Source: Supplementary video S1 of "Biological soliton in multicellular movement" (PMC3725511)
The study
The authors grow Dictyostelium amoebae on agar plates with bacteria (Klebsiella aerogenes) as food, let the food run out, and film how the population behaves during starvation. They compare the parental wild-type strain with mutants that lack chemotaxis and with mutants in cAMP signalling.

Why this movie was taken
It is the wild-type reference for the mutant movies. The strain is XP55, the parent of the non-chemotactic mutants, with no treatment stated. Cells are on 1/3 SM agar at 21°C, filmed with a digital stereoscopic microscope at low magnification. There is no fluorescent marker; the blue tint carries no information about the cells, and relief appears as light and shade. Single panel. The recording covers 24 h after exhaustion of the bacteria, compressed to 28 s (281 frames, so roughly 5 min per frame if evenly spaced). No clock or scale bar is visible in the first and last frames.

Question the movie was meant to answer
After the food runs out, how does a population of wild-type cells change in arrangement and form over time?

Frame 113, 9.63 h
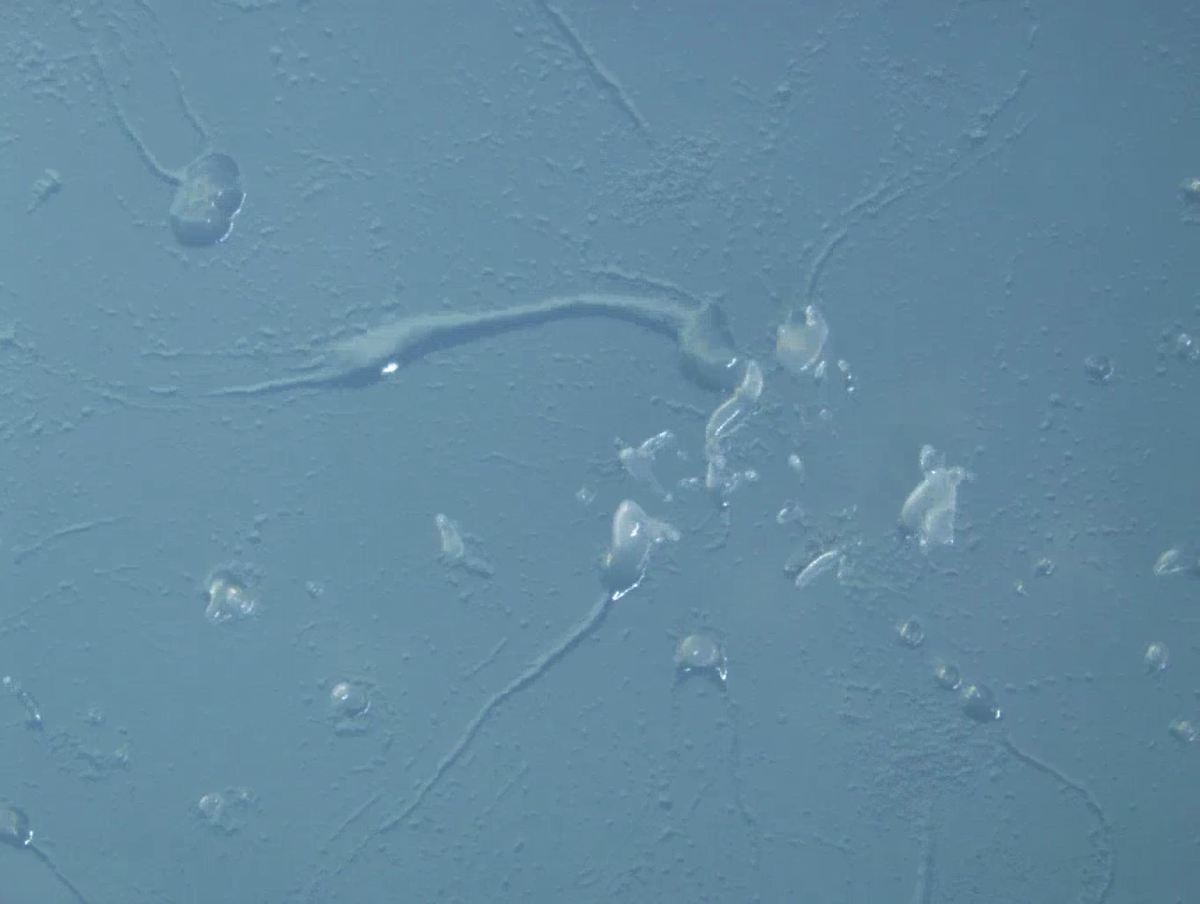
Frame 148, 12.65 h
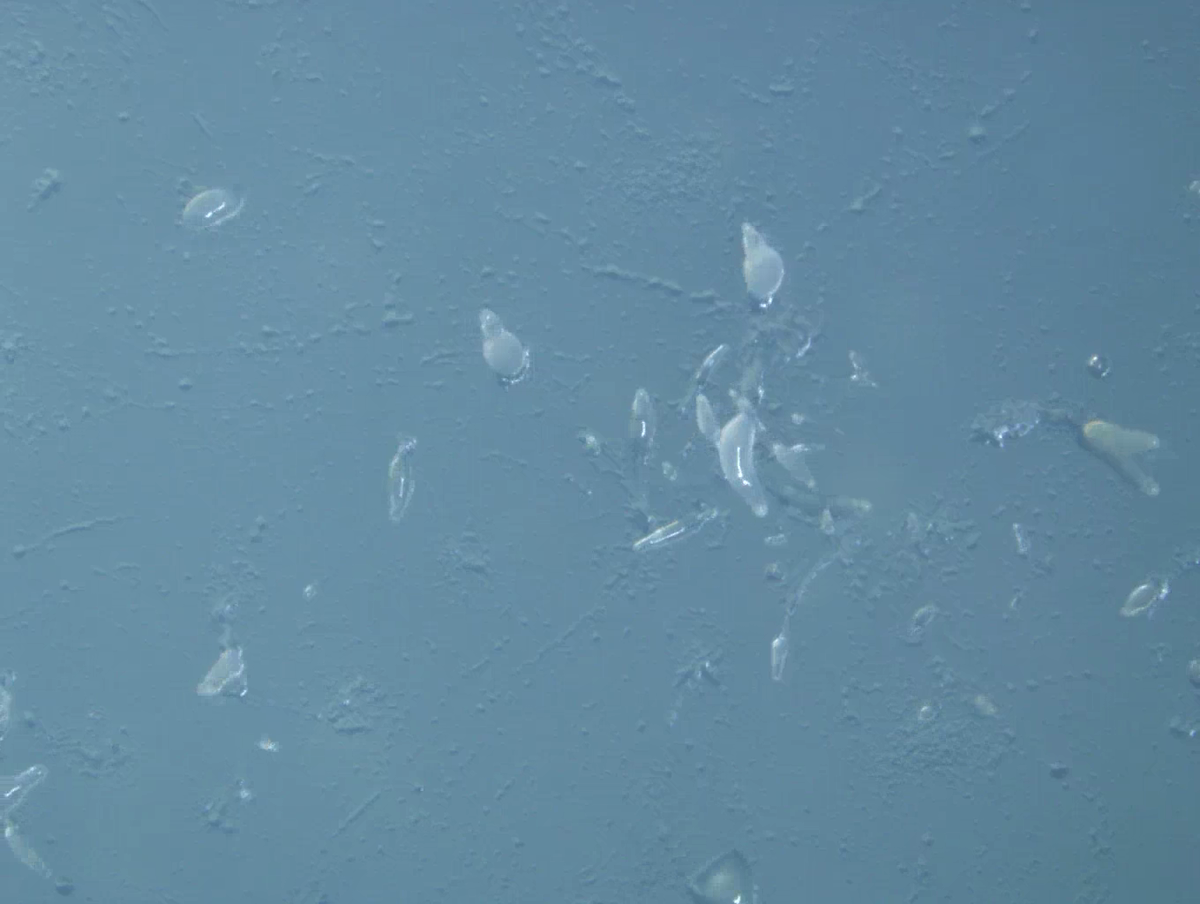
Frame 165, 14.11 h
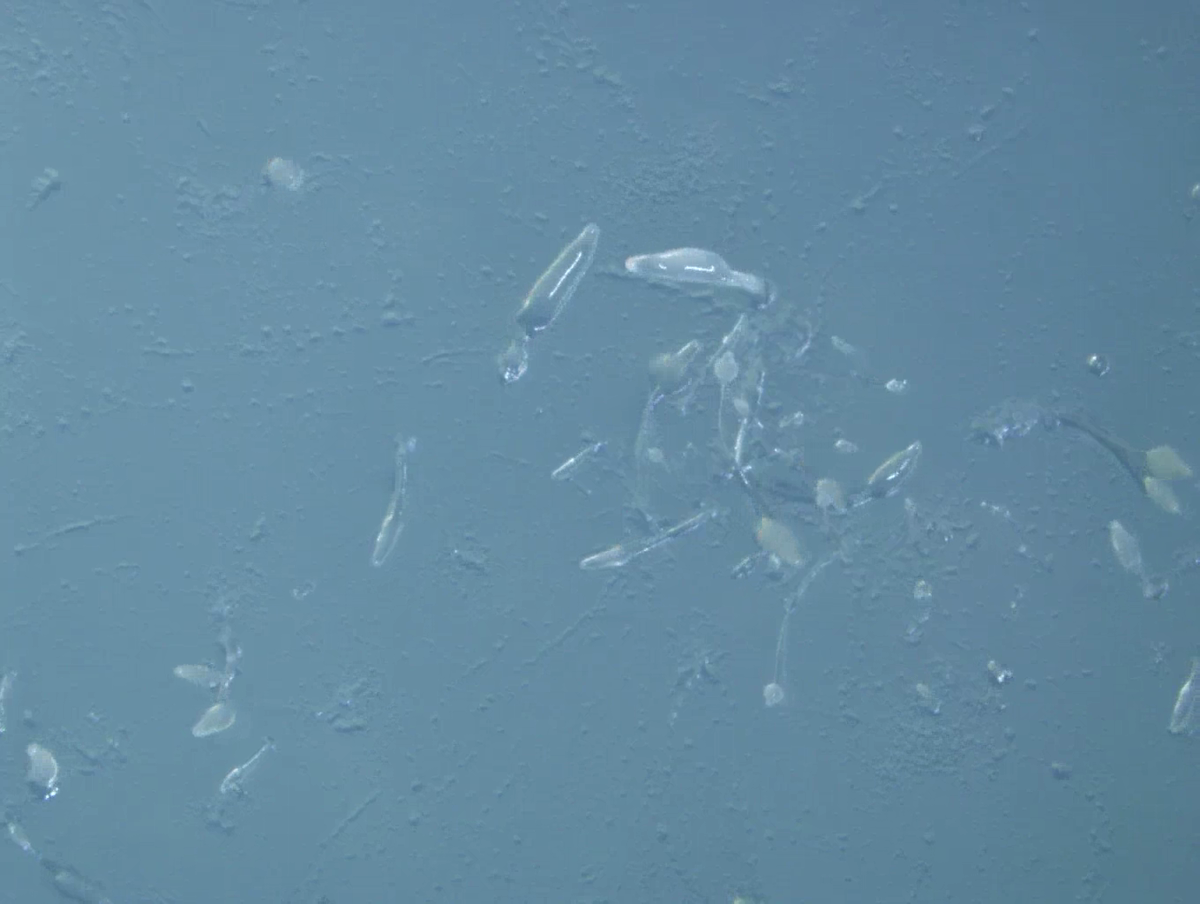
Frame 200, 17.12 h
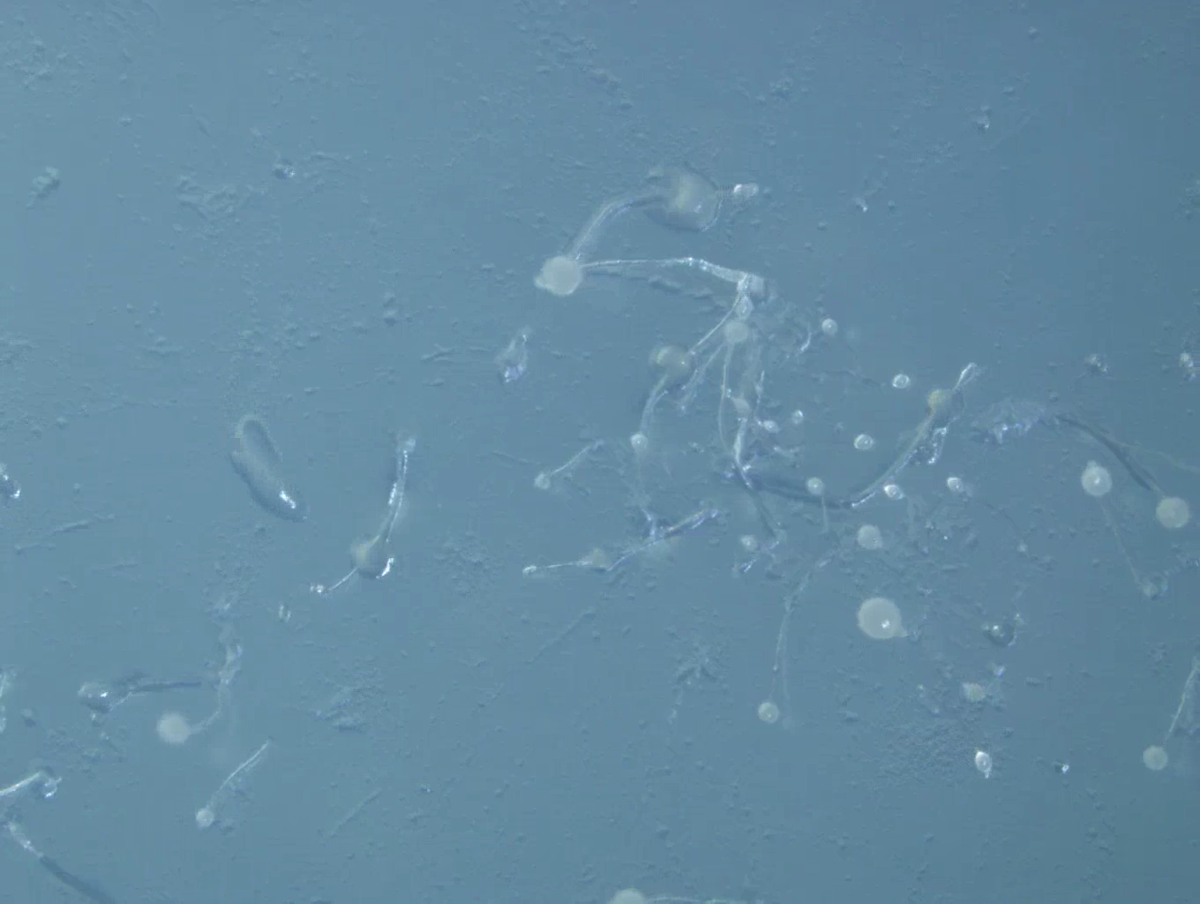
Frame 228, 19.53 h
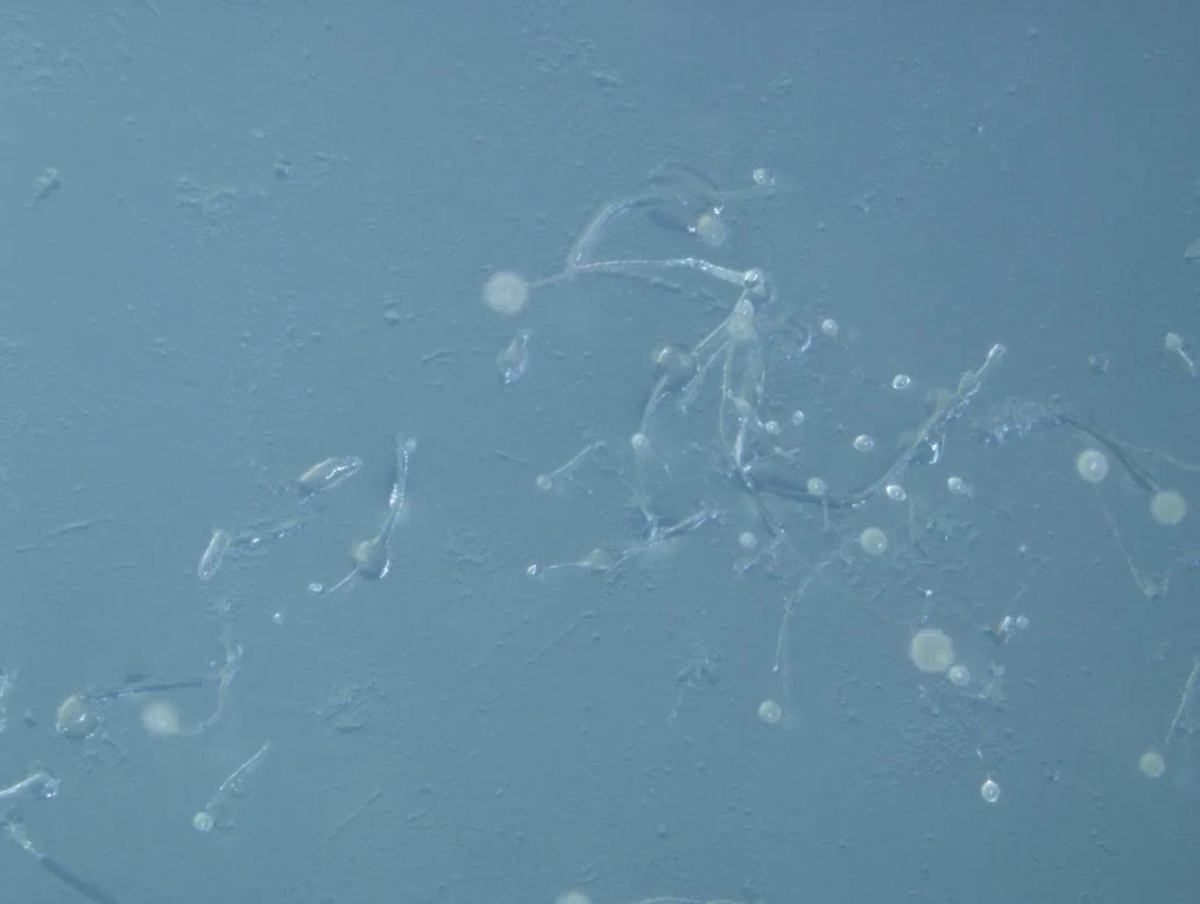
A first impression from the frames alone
Late slugs turn back toward standing culminants instead of dispersing from them. Seen: one slug leaves the old centre by about 11.6 h and pauses as a pear shape. By 14-15.7 h it has moved back beside the anchored large slug that is culminating there, where it seems to become the broad swelling. The late hook-mound slug doubles back by about 15.5 h and then runs fairly directly to an existing prong, which it meets at about 17.8 h. Established: migration is usually seen as dispersal, and rising fruiting bodies in other work repel each other, a response attributed to ammonia. Inference: older structures or their trails may attract or guide late slugs by sheath following, a moisture film, residual cAMP or another chemical. Two slugs could also do this by chance or because of a light gradient. The notes record the turns separately but not as a shared pattern.

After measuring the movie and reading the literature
Two late slugs turn back near fruiting bodies
In one film, two of five tracked late slime-mould slugs double back and pass close to standing fruiting bodies, but their paths show no aim at those bodies beyond chance, and each appears to turn after rearing up off the agar.

Starved Dictyostelium slugs usually crawl away and then fruit. The first reader saw two late slugs turn back towards standing fruiting bodies and proposed that older structures attract them. What cannot be done here comes first: no manipulation, no second wild-type movie and no side view exists, so cause is untested.

The turns are real in 2 of 5 tracked slugs. Slug A leaves the old centre heading up-left, shortens into a pear on a fixed foot, then leans out up-right. Slug B moves right from the hook mound, stands up, falls to the upper left, rears again and curls down to head south. Three of five sharp turns follow an apparently lifted phase and two are unclear. B's first fall did not set its heading, so a rule that the fall decides the direction is not shown.

What follows does not look like homing. A passes the tip of the large culminating slug C at about 50 px, lays its own stalk and swells beyond it without rising. The arch swelling is indeed A, but A does not join C. Much later its remnant bends onto C's stalk. B crawls about 380 px, comes within about 20 px of the prong's spore head, recoils and splits. One part reaches an older stalk base; a piece of the other touches the prong stalk and then leaves westward. Slugs D and E move away.

I compared 14 legs from these five slugs with random headings of equal length. The mean rank of end distance was 0.42 where chance is 0.50 with standard error 0.08, and averaging slug by slug gave 0.52. The same test gave 0.20 for simulated slugs aiming with 40 degrees of scatter, so good homing would have shown. Weak homing would not: at 60 degrees it gives 0.31 and at 90 degrees 0.43. Five of 14 legs, including B's long run, do rank below 0.25, against my reading. Light setting one heading is unlikely, since slugs move in different directions at once.

Contact capture is the remaining idea: 3 of 4 late pieces reach an older stalk, and 1 of those leaves.

The mutant movies opened contain no slugs. The paper passages read do not discuss any of this; Figure 1a happens to show both encounters, and its panels imply about 28 h of film rather than 24 h. Figure 2 has no wild-type slugs. The nearest opened paper reports spontaneous turning in the dark. I rate this an ordinary, weakly novel behaviour.

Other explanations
(1) Attraction to older structures from a distance (chemical, moisture, cAMP), about 0.12. For: ranks 0.13 for B's S leg and B2's S leg, 0.16 for F. Against: A overshoots C; B stops about 20 px short and recoils; D and E leave; pooled rank 0.42 where homing within 40 deg would give 0.20.
(2) Contact or sheath capture at short range only, about 0.20, compatible with the best reading. For: 3 of 4 late pieces touch or reach an older stalk (A's remnant, B1's piece, B2) and the fourth (rest of B1) stays near the prong foot. Against: 1 of those 3 (B1's piece) leaves westward; no comparison with inert objects.
(3) Common heading set by light, under 0.05. At f176-190 A goes E while B goes S; at f217-236 B1 goes NE while B2 goes W then S. Stage lighting is not described.
(4) Short-range repulsion such as the ammonia idea; not exclusive, not testable here. For: B's recoil and split. Against: A passes C at about 50 px, and C's head crosses A's stalk; B1's piece touches a stalk. Recoil may be mechanical.
(5) Artefact of tracking or file, under 0.03: debris and old feet stay put while slugs move.

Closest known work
Nearest: PMC12088058 (passages opened): tracked D. discoideum slugs in the dark show no preferred direction (r = 0.067) and turn spontaneously; lateral light gives r = 0.74. Same: turning with no target. Differs: no standing fruiting bodies tested in the passages read. Left as new here: only two examples of such turns beside fruiting bodies in wild-type XP55, with no demonstrated cause.
PMC2726288 (passages opened): first fingers fall to the agar as slugs; DIF-less (stlB) slugs break up and regulate, and culmination often begins along the agar; cites Bonner and Dodd 1962 for repulsive guidance by ammonia. Same: falling, splitting, stalk laid on agar. Differs: breakup and agar culmination are mutant traits there, and wild type here.
PMC4627915 (passages opened): migration towards light as dispersal, with cells left in the trail; no slug-structure encounters in the passages read.
PMC280324: tried, not in the open collection.
Searches 23-28, 35, 36 gave no report of slugs turning towards fruiting bodies in titles or openings; the classic papers are mostly outside this collection.

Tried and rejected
Rejected: A comes to rest at C or becomes part of it. Rejected: B simply meets the prong at f206-210; a gap remains and it recoils. Rejected: common heading set by light. Narrowed: 'every turn follows a lift' became 3 of 5 sharp turns, and B's first fall did not set its heading. Heading test repeated with closest approach (0.44), per slug (0.52), legs of at least 100 px (0.44, n = 10), without the leg that starts in contact (0.41), and jitter (0.39-0.44): none differs clearly from 0.50. Some favourable legs (0.13-0.16) exist, but picking them afterwards is not evidence. In a check the homing cut-off used was 0.373, although the printed label says 0.35. Drift by phase correlation was inconclusive (a moving slug in the box, output cut); stability rests on fixed debris. S3 and S7 had nothing to test.

